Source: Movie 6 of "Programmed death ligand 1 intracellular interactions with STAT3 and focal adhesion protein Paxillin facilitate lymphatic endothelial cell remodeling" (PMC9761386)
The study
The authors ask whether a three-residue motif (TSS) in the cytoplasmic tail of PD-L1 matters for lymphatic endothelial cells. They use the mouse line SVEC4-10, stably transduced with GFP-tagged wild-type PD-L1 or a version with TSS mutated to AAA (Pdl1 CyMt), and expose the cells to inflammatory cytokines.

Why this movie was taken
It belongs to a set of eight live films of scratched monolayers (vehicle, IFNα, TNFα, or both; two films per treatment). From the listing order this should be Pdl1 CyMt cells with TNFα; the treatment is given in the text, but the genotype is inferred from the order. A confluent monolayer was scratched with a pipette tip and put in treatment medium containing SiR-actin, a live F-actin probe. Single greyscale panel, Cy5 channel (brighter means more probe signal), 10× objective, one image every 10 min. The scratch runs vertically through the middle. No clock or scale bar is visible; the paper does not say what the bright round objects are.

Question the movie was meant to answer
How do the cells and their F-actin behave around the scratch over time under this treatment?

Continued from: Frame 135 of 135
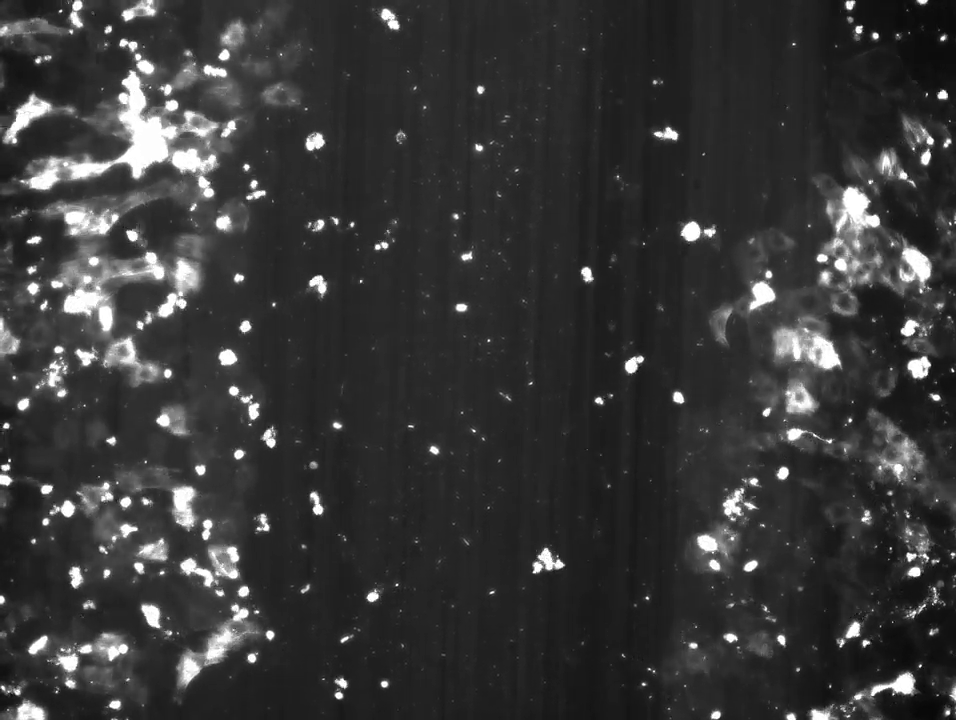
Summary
A scratched endothelial sheet normally closes when edge cells extend actin-driven lamellae, anchor them and pull followers along. Here cells probably carrying mutant PD-L1, under TNFα, did move collectively, but very slowly. Both sheets drifted into the gap throughout, narrowing it by roughly a tenth, while debris lying in the gap stayed still. The film covers 18 h: about one frame in five repeats the one before, leaving 109 distinct images at 10 min.

Locally, F-actin kept remodelling. For about 2.5 h the margins mainly contracted and reshaped. At about 6 h (frame 44) the lower left margin recoiled within 10 minutes into an actin-poor hole, which neighbouring cells then re-covered over the next 6–8 h. A fan-shaped lamella below it grew until about 12–13 h and collapsed soon after 14.5 h. Further holes opened, one of them (about 17 h) still open at the end. Some cells rounded, compacted or fragmented, probably through detachment or death. Rising signal could reflect SiR-actin uptake as well as more F-actin.

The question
The movie answers it partly. It shows how cells behave: slow advance of both sheets, reversible protrusion and contraction, sudden tearing with slow re-covering, and some rounding or fragmentation. Frames 1 and 135 show the limited closure; frames 43–44 the first hole opening and 92 its near closure; frames 109–113 the lamella's collapse. F-actin appears as stress fibres, concave edge bands and dense masses.

It does not show that TNFα or the TSS mutation causes any of this. In Movies 1 and 2, probably the vehicle films by listing order, the gap also stays open for 18 h; the sheet in Movie 2 moves somewhat more slowly than here, that in Movie 1 about as fast. Slow closure is therefore not peculiar to this treatment. Loose bodies in the gap are at least about twice as dense here and in Movie 5 (probably also TNFα) as in Movies 1 and 2, which would fit more detachment or death under TNFα. With one field each and inferred labels, that is only a hint. Round bodies are unidentified, and faint fronts are hard to trace, so closure is approximate.

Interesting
1. Brightly and weakly labelled regions of each sheet advance at similar speed, and slow closure recurs in the probable vehicle films. A shared condition may limit migration. SiR-actin is derived from jasplakinolide, which stabilises actin and reduced scratch closure by endothelial progenitor cells [PMC3511387]. Confidence is moderate for the pattern, low for the cause. Compare probe doses with probe-free wounds in phase contrast.

2. Holes open within about 10 minutes; two near the lower left margin then shrink over one or more hours. Fast failure followed by slow crawling fits tension snapping an anchor and lamellipodia re-covering the space. In other endothelium, TNFα drives cycles of small junctional gaps and resealing lamellipodia [PMC12454053]; these holes may be a larger relative. Confidence is high for the timing, low for the link. Image VE-cadherin with a myosin inhibitor, in TNFα and vehicle.

3. The small cell on the opposite margin keeps an actin tether for the whole 18 h while its shape alternates between straight and curved or wavy. This suggests a lasting attachment under fluctuating load, perhaps a retraction fibre or a junctional bridge. Confidence is moderate that it persists, low on its identity. Image VE-cadherin and paxillin at higher magnification and combine with traction microscopy.

